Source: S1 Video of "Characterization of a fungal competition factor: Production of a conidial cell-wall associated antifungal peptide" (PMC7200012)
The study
B. bassiana shares soil and plant surfaces with other fungi. The authors found a gene for a small peptide, BbAFP1, related in sequence to known antifungal proteins. They produce it in yeast, purify it and test what it does to other fungi, including the plant pathogen Alternaria brassicae.

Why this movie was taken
It is part of the tests of how BbAFP1 might act on a target fungus. A. brassicae conidia were pre-cultured for 5 h at 26°C in potato dextrose broth, then treated with BbAFP1 labelled with the green dye FITC (5 µM in the methods). Green shows where the labelled peptide is; there is no other marker. Single-panel confocal time-lapse. The caption says imaging began after 10 min of treatment, one image every 5 min, played at 24 frames/s. No clock is printed and the total duration is not stated; the file repeats images (about 42 distinct among 179). Scale bar 25 µm.

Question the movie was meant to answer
Where is the labelled peptide relative to the fungal cells, and does its location or brightness change with time?

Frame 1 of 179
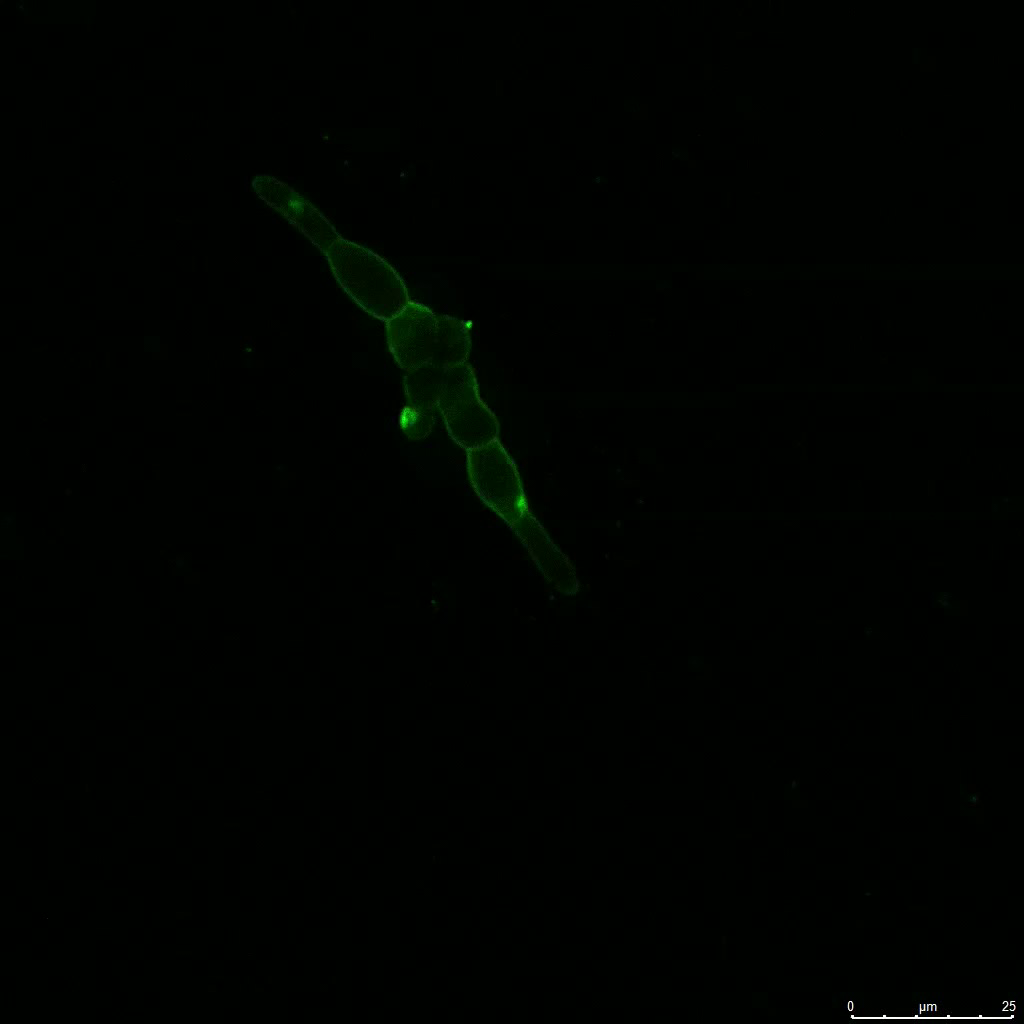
The target is a germinating *Alternaria brassicae* spore, whose compartments are divided by cross-walls (septa). Each compartment has a plasma membrane inside a wall of chitin, glucans and glycoproteins. The compact cluster of cells in the middle is probably the spore body; the beaded, swollen compartments and the narrow, round-ended extensions at both ends are probably germ-tube cells, and the small round lateral cell another tube just emerging. The study's untreated germling has the same build, with only its compact body visibly pigmented, so the swellings need not be an effect of BbAFP1. The experiment asks whether FITC-labelled BbAFP1 stays on this envelope or enters the cells. In *Penicillium digitatum*, two related proteins sat at the surface after 5-10 min; AfpB then entered within about 15 min, while PAF stayed outside much longer [PMC7449623].

About 10 min into treatment, the peptide is mainly at the cell periphery. It outlines the swollen compartments and several septa, while most interiors remain dim; the end extensions are outlined more faintly. Wall and membrane lie too close together to separate here. Peptide is also concentrated locally: in the lateral cell, where a swollen compartment meets one extension, at a spot inside the other, and at a speck on the spore surface. These could be early uptake, damaged sites or surface aggregates. Without an unlabelled control, some autofluorescence is possible too.

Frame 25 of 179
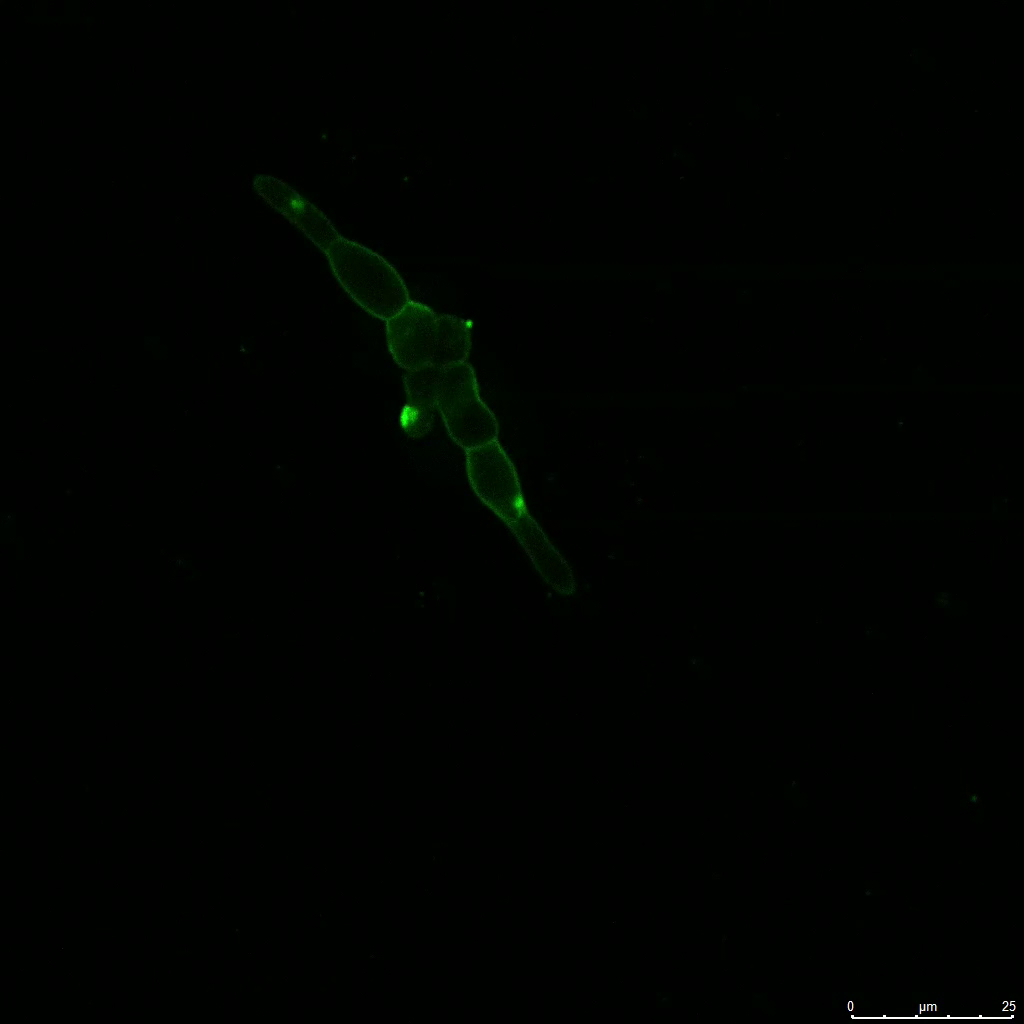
BbAFP1 remains mostly bound at the cell envelope, and the compartments still largely keep it out. Outlines and septa stay labelled while interiors remain dim, so binding has not yet led to general entry. About 10 min have passed at the stated 5 min per image, so an intact wall or membrane is probably still limiting entry.

The clearest change is in the small lateral cell, where the intensely labelled part of the peptide patch more than doubles in area while the rest of that cell stays darker. Peptide is probably still accumulating there, perhaps at a locally more accessible wall or a leaky spot in the membrane, though a slight focus shift could contribute. The spot inside the farther extension also brightens by about a third, and the deposit at the other extension's base gains a little, so all three sites are collecting peptide while the coat around them is not.

Neither presumed germ tube lengthens noticeably. Growth may have stalled, but without an untreated spore followed for as long this cannot be attributed to BbAFP1.

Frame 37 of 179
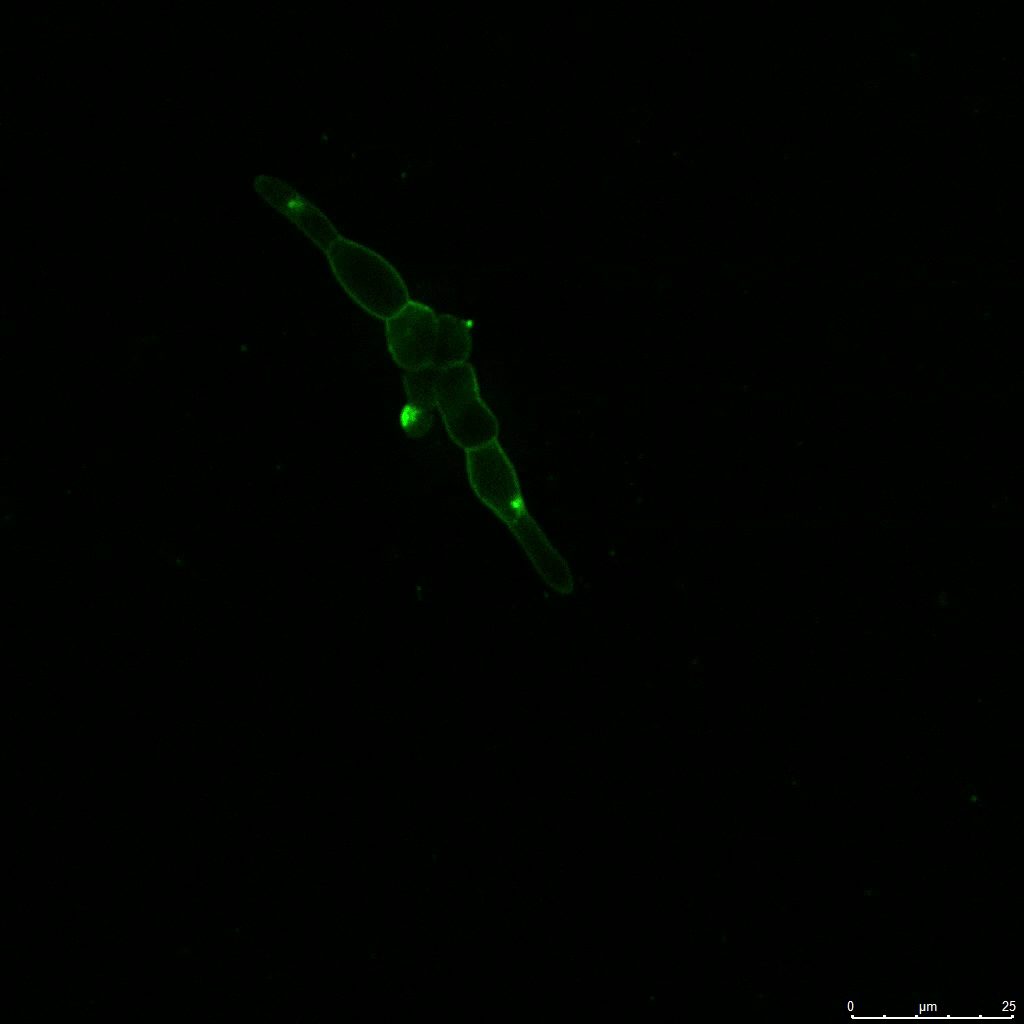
BbAFP1 still coats the envelope and septa without flooding the compartments, so the barrier to general entry holds over another 5 min.

The concentrated peptide is less static than the coat. At the base of one presumed germ tube, the deposit becomes brighter and rounder and sits slightly farther inside the swollen compartment, rather than flush against its side. The deposit in the opposite extension also gains label, by roughly a quarter, and lengthens slightly. Such small rearrangements would fit peptide gathering in a membrane-bound body, such as an endosome or vacuole, or in a cytoplasmic aggregate. This makes fixed wall binding a less complete explanation for these two spots, but the shift is well under a micrometre, and slight movement or refocusing could produce it.

The lateral cell keeps its one-sided patch, with little further spread into its darker remainder. Neither extension lengthens noticeably.

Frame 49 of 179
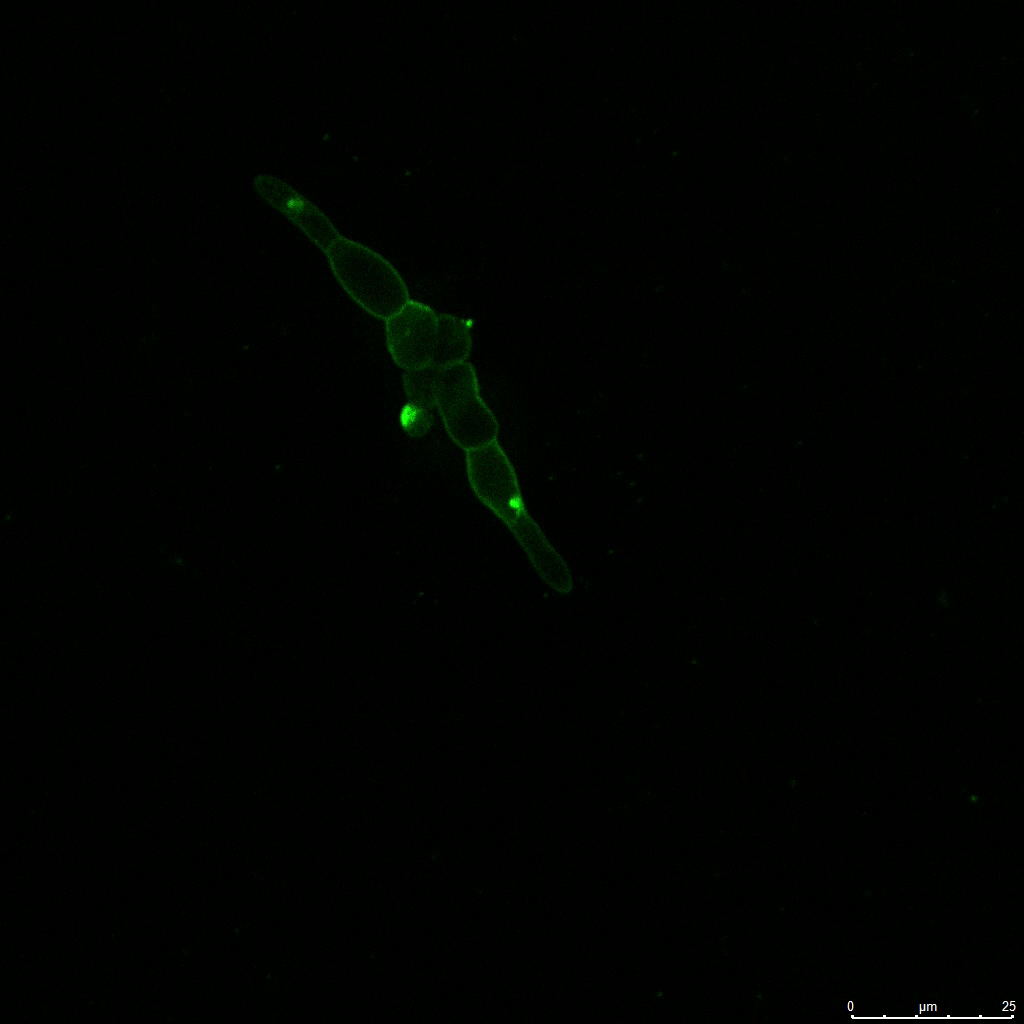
BbAFP1 keeps building up at one site while most of the germling still holds it out. At the base of one presumed germ tube, the concentrated peptide rounds up into a larger, more uniformly bright body, roughly 1.5-2 µm across, just inside the swollen compartment. A fainter streak still links it to the envelope near the junction with the germ tube. The nearby outline does not brighten with it, so this looks like local accumulation rather than stronger labelling everywhere.

The rounded shape slightly favours peptide gathered in a vacuole-like compartment or a growing aggregate over a flat patch on the wall. The streak may be peptide still passing inward from the envelope, or only a remnant of the original deposit. Without a membrane or vacuole marker, and with focus able to change apparent size, neither is settled. A faint small spot is also becoming visible inside one rounded cell of the spore body.

The compartment holding the growing deposit is now about 6% narrower than at the start, while its neighbour across the septum is not. It may be losing a little water or turgor, although tilt could contribute. The remaining compartments stay dim and neither germ tube extends, so there is still no sign of wholesale membrane failure.

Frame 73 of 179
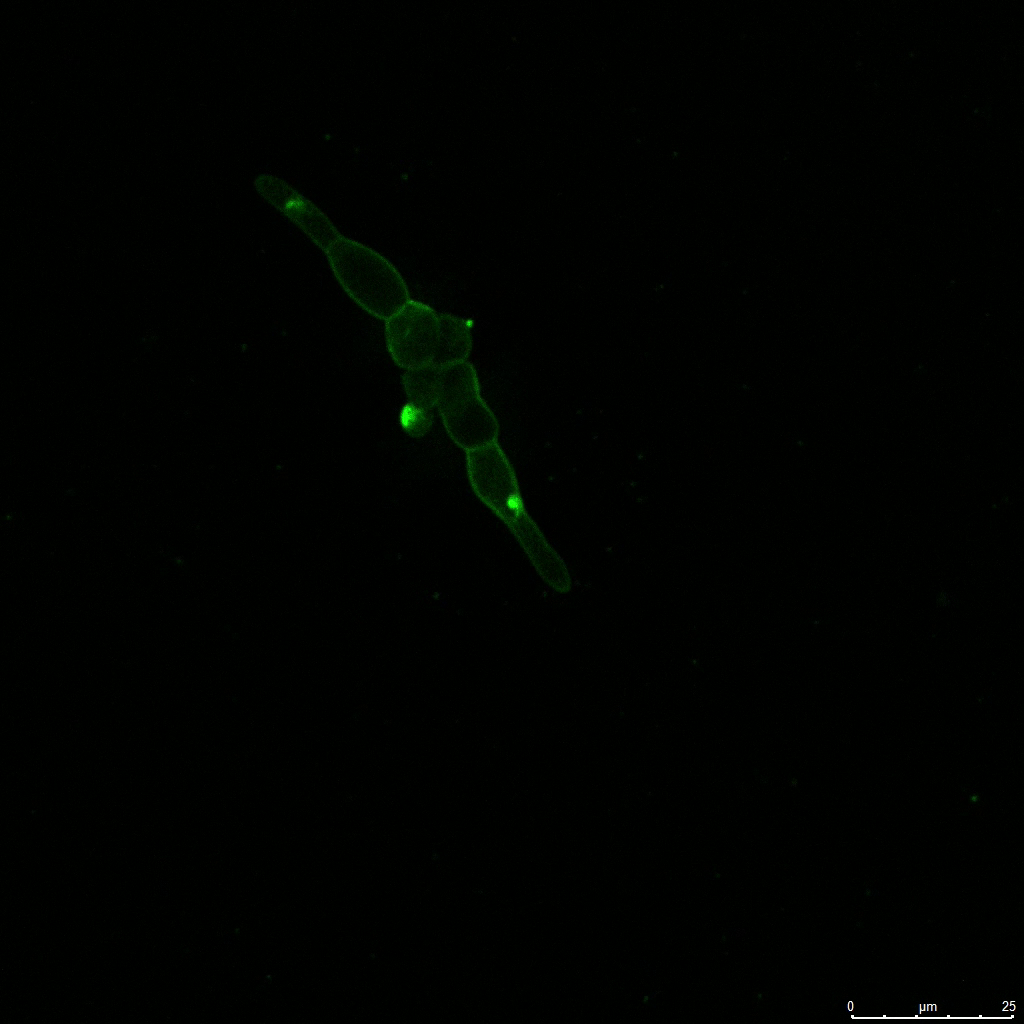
BbAFP1 is still being concentrated at a few sites rather than released through the germling. At the base of one presumed germ tube, the body now has a bright core about 2 µm across with a dimmer zone on its envelope-facing side, together roughly 2.5-3 µm. The core sits a fraction of a micrometre farther inward, and the streak toward the junction persists. A dense deposit within or against a larger, weakly labelled membrane compartment would fit, as would new peptide collecting around an aggregate. The lasting streak makes a brief passing connection less likely, but a static remnant or a membrane fold remains possible.

In the opposite extension, the peptide becomes more elongated without clearly accumulating, so the two sites are not behaving alike. The lateral cell's patch stays one-sided. Over another 10 min the other compartments remain dim, so local accumulation has not yet led to general permeabilisation.

The swollen compartment with the deposit continues to narrow slowly, now by about 10%, and its tube tip has drawn back by roughly half a micrometre rather than advanced. Its neighbour keeps its width. That pattern fits gradual turgor loss in the loaded cell better than stalled growth alone, though it is not a pressure measurement.

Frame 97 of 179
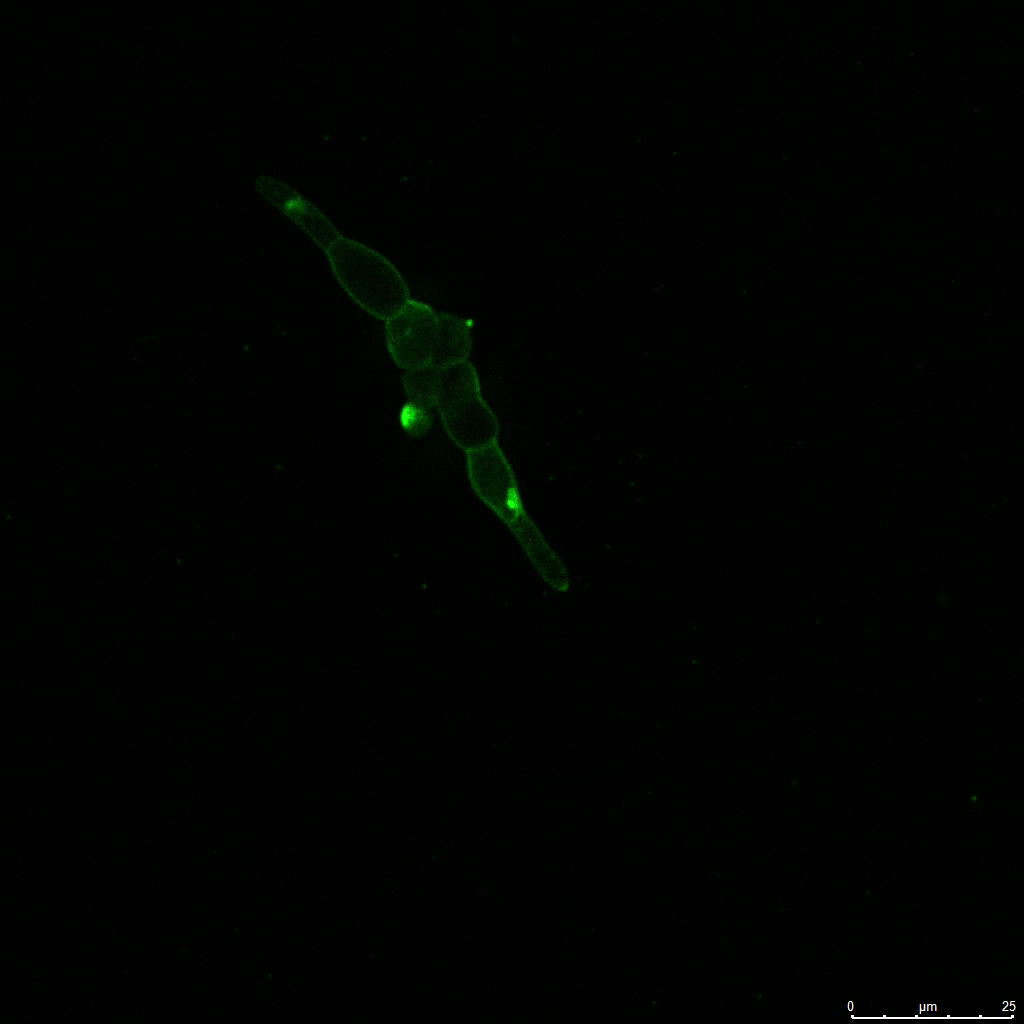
BbAFP1 accumulation at the base of this germ tube now extends along the inside of the swollen compartment, away from the tube. The rounded core stays almost in place, but the formerly dim zone beside it brightens and a new lobe appears beyond it, making a body about 3 µm long and 1.5-2 µm wide. Only a small bud is present after the first 5 min; most of the lengthening comes in the second 5 min.

Peptide could be filling a neighbouring vacuole or endosome, or two peptide-loaded bodies could be merging or moving into the same plane. An aggregate growing against the membrane remains possible. The streak toward the junction persists and curves slightly, but shows no directional transport.

A second site now labels: peptide collects at the very tip of the same tube, where the signal about doubles. The tip is where wall and membrane are youngest and where endocytosis is normally active, so either easier binding or local uptake could explain it; contraction of the tip could also concentrate the coat. The tube narrows noticeably at the same time.

The surrounding compartment remains mostly dim, the lateral cell keeps its one-sided patch, and the opposite deposit gains little. General entry is still not evident after another 10 min.

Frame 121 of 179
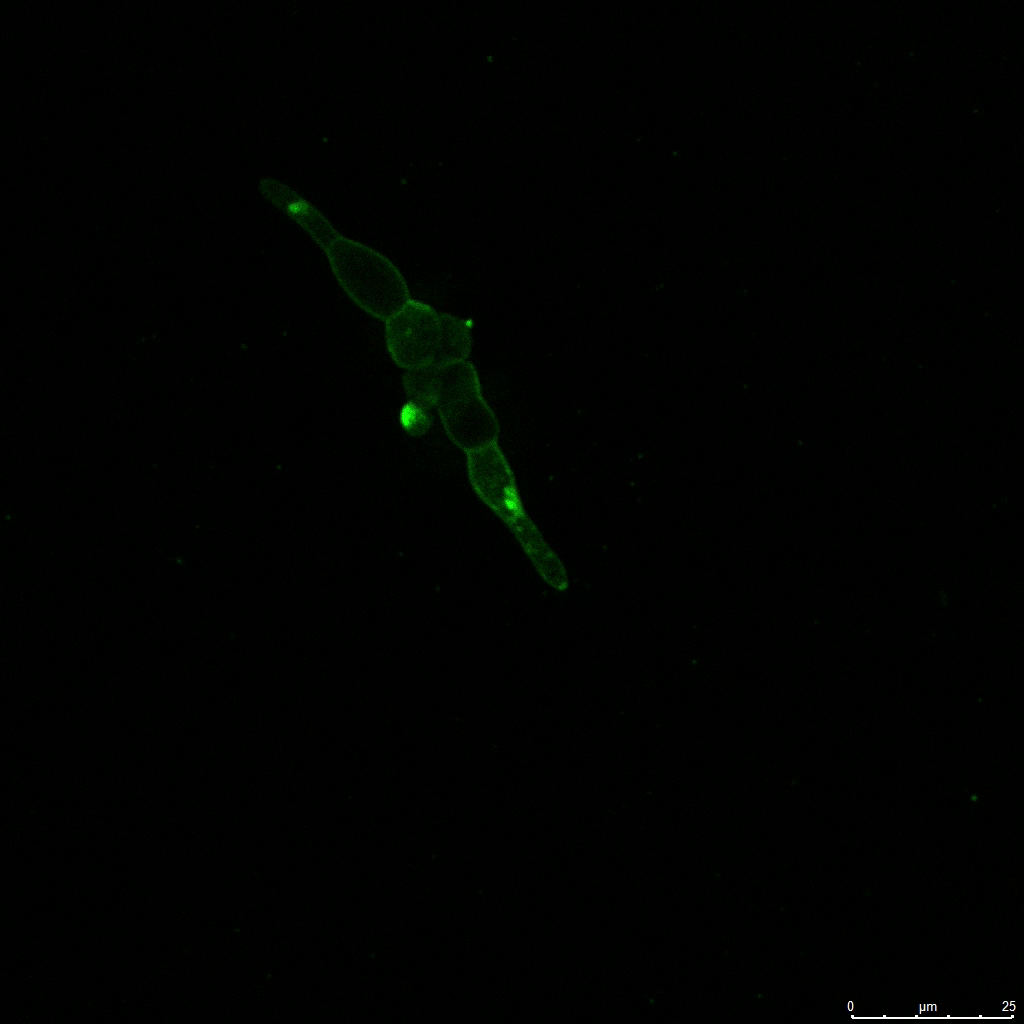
BbAFP1 is now spreading beyond the single deposit, within the germ tube and the swollen compartment that bears it. Within 5 min small puncta stand out along the tube, and they persist in the next image while the tube's interior becomes about half as bright again. By then patches also line the inside of the swollen compartment's envelope and a faint, uneven haze fills part of its interior. The neighbouring compartment across the septum stays dark, so this is not simply a brighter image or stronger labelling everywhere. The change is confined to what is apparently one cell unit, although a septum between tube and compartment cannot be excluded.

Puncta with weak haze would fit endocytic vesicles or small vacuoles carrying peptide, or peptide leaking through a weakening membrane and binding organelles. The large body keeps its bright core but loses its crisp edge, and the streak blends into surrounding label, so some peptide may be redistributing from it. The labelled spot at the tube tip remains.

The opposite tube now shrinks too, narrowing by roughly a sixth over this interval while its deposit becomes more compact and brighter. Its interior has not filled, so the loss of width there precedes any general entry; falling turgor is a likely cause, not a proven one. The lateral patch persists.

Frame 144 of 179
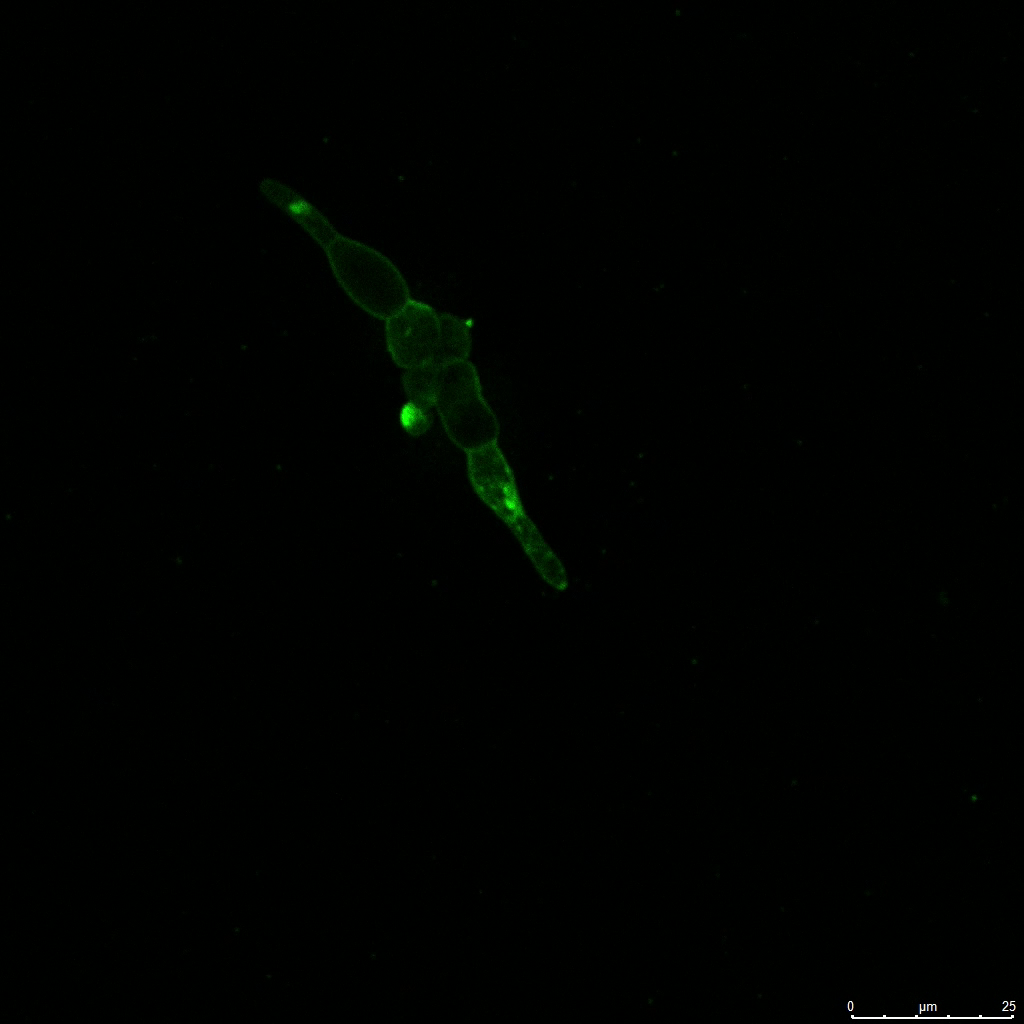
BbAFP1 is now reaching much of the interior of this one cell unit, probably its cytoplasm, instead of staying mainly in one deposit. The haze of the previous image strengthens into a patchy label through the tube-side half of the swollen compartment and more weakly toward the septum. This is the largest single step so far, but it continues a rise already under way, so it fits a barrier failing over many minutes as well as one sudden rupture. Only one new image, 5 min later, covers the change. Label surrounds rounded dark areas, as expected if peptide binds cytoplasm and membranes but is excluded from vacuoles or lipid droplets; in *Penicillium digitatum* the related AfpB also fills cytoplasm and spares vacuoles [PMC7449623]. Discrete puncta also appear along the inner envelope.

The large body's outer lobe breaks into irregular patches while its core persists, so a peptide-loaded compartment may have ruptured or fragmented. Peptide crossing a failing plasma membrane is an alternative, and the two could occur together; a death marker would be needed to tell whether the cell has died.

The neighbouring compartment stays dark, arguing against a general focus or brightness change. Its septal pore is perhaps plugged, as happens beside wounded cells in another ascomycete [PMC5656841]. The opposite deposit gains moderately without flooding its tube, the lateral patch persists, and neither tube lengthens.

